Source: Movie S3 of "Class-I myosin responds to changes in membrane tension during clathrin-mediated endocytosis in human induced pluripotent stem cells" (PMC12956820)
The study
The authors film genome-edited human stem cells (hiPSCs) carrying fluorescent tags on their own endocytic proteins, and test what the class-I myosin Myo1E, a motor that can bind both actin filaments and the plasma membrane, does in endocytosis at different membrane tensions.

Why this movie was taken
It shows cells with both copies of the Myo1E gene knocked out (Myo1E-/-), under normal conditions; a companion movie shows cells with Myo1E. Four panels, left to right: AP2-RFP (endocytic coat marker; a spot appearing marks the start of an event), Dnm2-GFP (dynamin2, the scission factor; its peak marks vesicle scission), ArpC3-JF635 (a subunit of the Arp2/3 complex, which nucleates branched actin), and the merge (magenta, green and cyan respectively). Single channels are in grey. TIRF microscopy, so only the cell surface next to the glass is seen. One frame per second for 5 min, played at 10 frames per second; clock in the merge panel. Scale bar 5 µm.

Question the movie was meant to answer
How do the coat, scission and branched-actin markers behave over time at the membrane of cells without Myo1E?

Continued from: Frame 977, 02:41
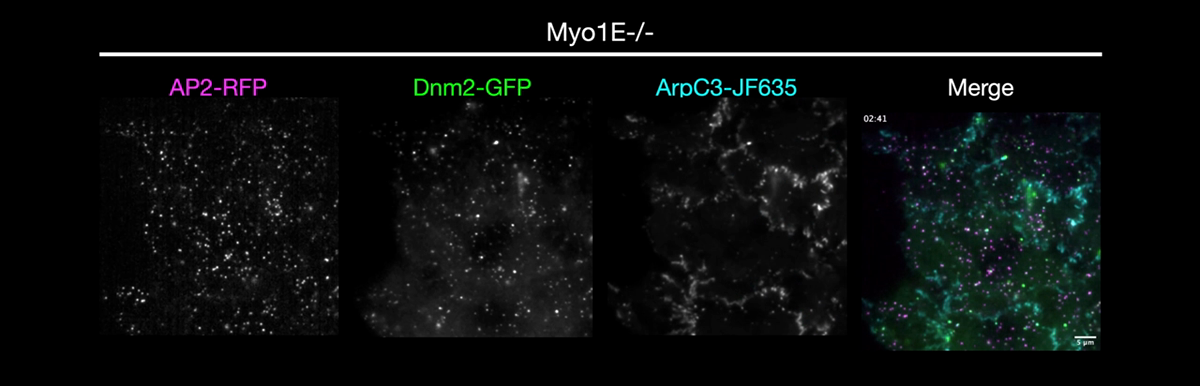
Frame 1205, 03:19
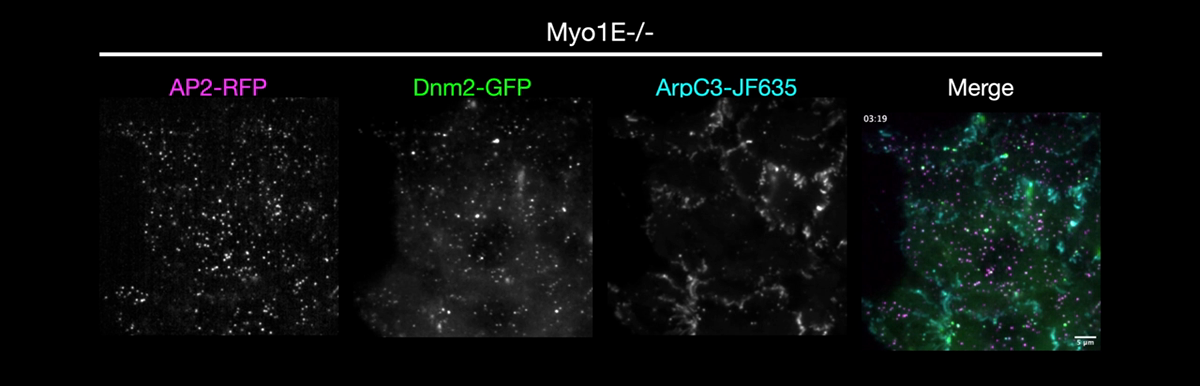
Late endocytic steps continue without Myo1E, but at different speeds. The bright Dnm2 spot just beyond the weak-haze patch loses its weak AP2 by about 02:45, falls to about half its Dnm2 by 02:50 and is gone by about 03:00. A small ArpC3 spot there persists and slightly brightens as Dnm2 falls, then weakens by 03:19. The coat going first, dynamin next and actin last fits scission better than a plaque, though this dynamin fall is slow and an abandoned pit remains possible.

A few microns away, the interior site that has long held AP2, Dnm2 and ArpC3 gains still more Dnm2, reaching its brightest by 03:19 with its ArpC3 unchanged. Dynamin and branched actin are thus both in place without release, as at a stalled pit or plaque. Another site near a contact also strengthens in Dnm2.

The ribbon-tip site keeps bright Dnm2 and ArpC3, and its Dnm2 lengthens along the tip, more like a membrane fold or pit cluster than one neck. The Dnm2 patch beside the fan narrows to a streak as the marginal network reorganises.

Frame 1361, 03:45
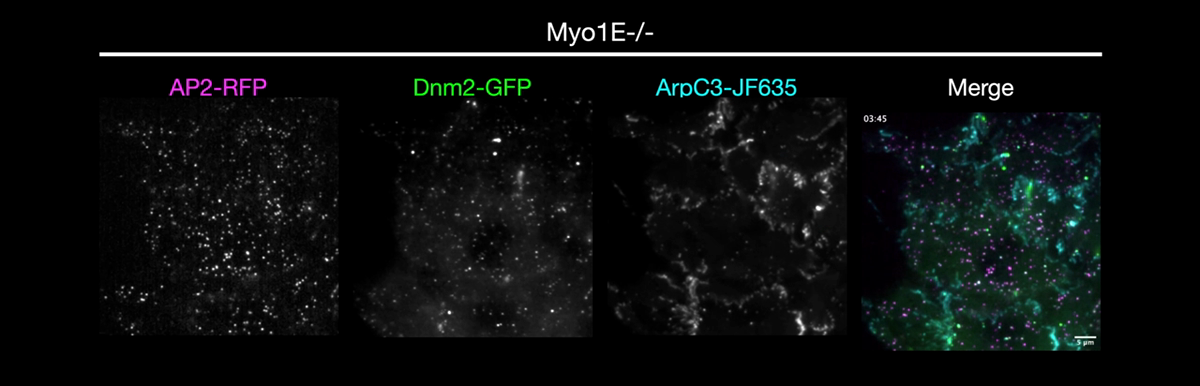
Dynamin starts to leave one interior site while accumulating at another, so its recruitment and release both continue without Myo1E. The long-lived interior site that holds AP2, Dnm2 and ArpC3 begins losing Dnm2 from about 03:30 and is down by about a third at 03:45. Its ArpC3 focus stays distinct and weakens too, and AP2 remains. Scission would normally end in a sharper drop, so this slow decline may reflect an abandoned attempt or several pits finishing separately; a new Dnm2 spot with AP2 appears right beside it.

Near the contact, just beside the long-lived irregular Dnm2 structure, a faint spot brightens to a compact peak by about 03:36 and holds. This opposite change argues against bleaching as the cause of the interior loss. No AP2 is detectable at it, so dynamin may be gathering somewhere other than a coated pit. The irregular structure itself lengthens into an arc alongside ArpC3 at the ribbon tip.

The Dnm2 streak by the fan becomes more compact and brighter, while the nearby ArpC3 rim remodels locally. That still fits dynamin in cortical actin or a membrane fold rather than one pit.

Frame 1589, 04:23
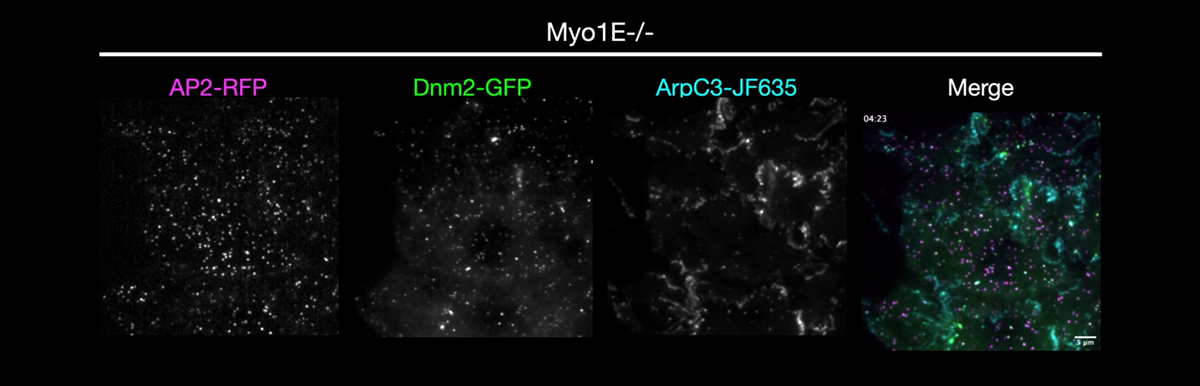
Dynamin now leaves the compact site near the contact that had filled by about 03:36: Dnm2 stays bright to 04:04 and is nearly gone by 04:10. The drop is quick, but AP2 never appeared there during the rise, hold or fall, so this was probably dynamin on a membrane other than a coated pit, and it is weak evidence for clathrin-mediated scission.

At the long-lived interior site, most of the Dnm2 has gone by about 04:15, while AP2 and a weaker ArpC3 focus remain. Coat and actin outlasting dynamin point to an unproductive attempt or a plaque rather than release.

At the edge of the weak-haze patch, a site carrying AP2, Dnm2 and a distinct ArpC3 focus gains a bright neighbour by about 03:55 and persists as an elongated pair. Arp2/3 thus gathers with dynamin at coats well away from the main contact ribbons, again without Myo1E.

At the margins, an ArpC3 patch below the fan extends into an open loop, and strands radiating from the lower contact shift and lengthen. Arp2/3 is probably building a small ruffle there.

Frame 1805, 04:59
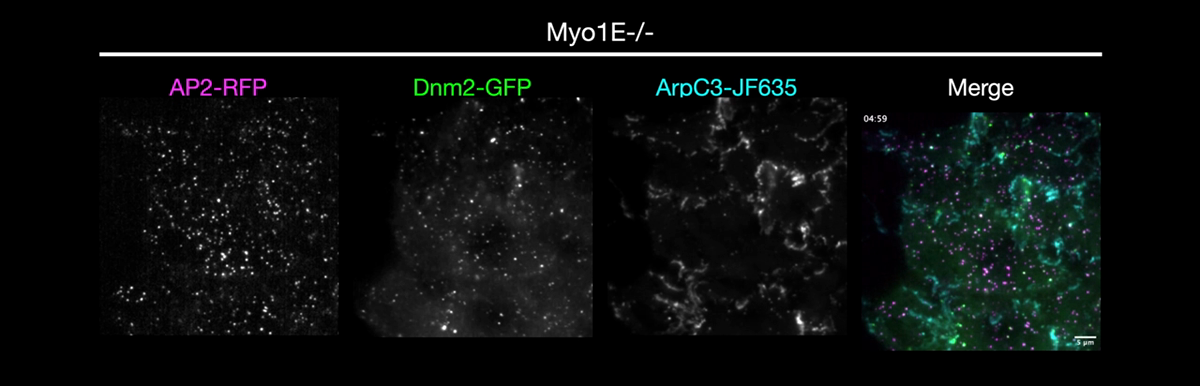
Dynamin now leaves the elongated pair at the edge of the weak-haze patch, and actin leaves last. Both members hold Dnm2, AP2 and a shared ArpC3 focus until about 04:25. One loses Dnm2 and most AP2 by about 04:30, while the other dims and is gone by about 04:45. The ArpC3 focus stays bright through the first loss, then fades slowly and is faint by 04:59. Coat and dynamin dropping together while branched actin lingers for seconds fits scission of two adjacent pits at different times, although abandonment is not excluded. Actin assembly and disassembly at such coats thus go on without Myo1E; whether they are slower or weaker needs comparison with the companion cells.

The long-lived interior site finally loses its ArpC3 while its AP2 remains. Elsewhere the tip of the Dnm2 streak by the fan strengthens and stays bright, so dynamin keeps being recruited.

Arp2/3 keeps gathering into short, bright parallel bars across from the fan's rim, probably a small ruffle or fold, while the lower contact's strands shorten and curl.

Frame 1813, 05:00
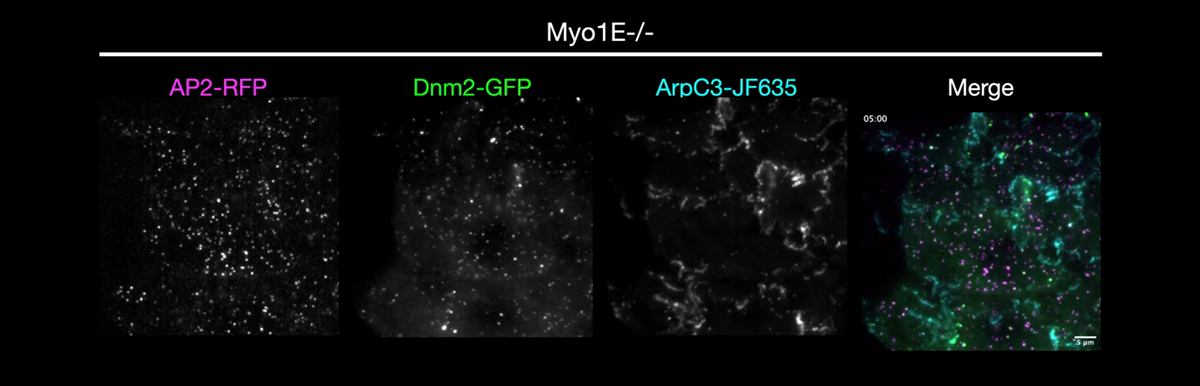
The endocytic sites did not visibly advance in this last second: AP2 coats and Dnm2 spots hold their places, including the bright tip of the Dnm2 streak by the fan. The ArpC3 bars and curled contact strands also keep their shape. The slightly weaker Dnm2 haze is too small and sudden a change to mean that dynamin left the cytosol.

The recording therefore ends with many sites still in progress. Beneath the weak-haze patch, several AP2-rich coats resolve as separate spots with little Dnm2, more like neighbouring pits before dynamin arrival than one continuous plaque, though whether they are the earlier cluster is uncertain.

Over five minutes without Myo1E, dynamin came and went at individual sites, ArpC3 appeared at a few interior ones, and marginal actin kept remodelling. Myo1E is thus not essential for these steps, but slower or weaker actin assembly at pits remains possible and needs lifetimes measured against cells that have the motor.

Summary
These stem cells keep clathrin-mediated endocytosis running without Myo1E. AP2 builds coats, dynamin2 collects at pit necks to cut vesicles free, and Arp2/3 can add branched actin that normally helps pull the membrane inward. AP2 coats stay numerous from 00:00 to 05:00, while individual sites turn over out of step. Dnm2 and AP2 left one site together by about 00:24 and a short-lived one by 01:07, both without visible ArpC3. An isolated interior site gathered Dnm2 and ArpC3 from about 00:40, lost Dnm2 sharply by 01:52 and its ArpC3 by about 02:06. An edge pair lost Dnm2 between about 04:25 and 04:45, with ArpC3 again fading last. Other sites were slow or unproductive: a compact site lost Dnm2 from about 00:48 but kept its coat, and one interior site held AP2, Dnm2 and ArpC3 for minutes before losing Dnm2 gradually (03:30 to 04:15) and keeping AP2. Most ArpC3 lay along contacts, where the network remodelled throughout, ending as a curled rim, bright bars and radiating strands.

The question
The movie answers this partly. Without Myo1E, AP2 coats persist across the surface, Dnm2 both accumulates and leaves, and ArpC3 gathers at a minority of interior coats. The order can be read at a few of them. At the isolated site AP2 faded first (about 01:28 to 01:40), Dnm2 fell next (01:46 to 01:52) and ArpC3 last (by 02:06). ArpC3 had built there for about 50 s before the Dnm2 peak, whereas in these stem cells with Myo1E most ArpC3-positive sites reach it within 30 s (PMC9217951). That suggests slow actin-assisted pits, but from one site. Across the interior, Dnm2 stays of 10 s or more have a median of about 23 to 27 s, close to the companion cells with Myo1E; with one field each and separate display scaling, this neither shows nor excludes a delay. Dnm2 loss alone does not prove scission. Whether Myo1E loss lengthens events or reduces actin needs tracked lifetimes from many cells.

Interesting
1. A diffuse Dnm2 patch lies beside the ArpC3 fan (00:00 to 02:41), later narrowing to a streak with a bright tip (05:00). Dynamin2 may work in cortical actin or a membrane fold. I am moderately sure that it is not a single pit, but not of its role. A compact Dnm2 spot near a ribbon tip (03:25 to 04:10) also never showed AP2. Inhibiting Arp2/3 and adding membrane and clathrin markers would separate actin binding, closeness to the glass and pits.

2. A patch of weak Dnm2 haze persists throughout while AP2 spots remain in it. An organelle, perhaps the nucleus, probably excludes cytosol there and might alter local tension or coat lifetime. The exclusion is likely; any effect on coats is a guess. Organelle labels, a tension probe and coat lifetimes inside and outside the patch would test it.

3. Arp2/3 forms short parallel bars across from the fan's rim, gathering from about 03:45 and brightest at 05:00. They could be small ruffles or membrane folds between neighbouring cells; confidence is low. Three-dimensional imaging with membrane and junction markers, in cells with and without Myo1E, would show which.

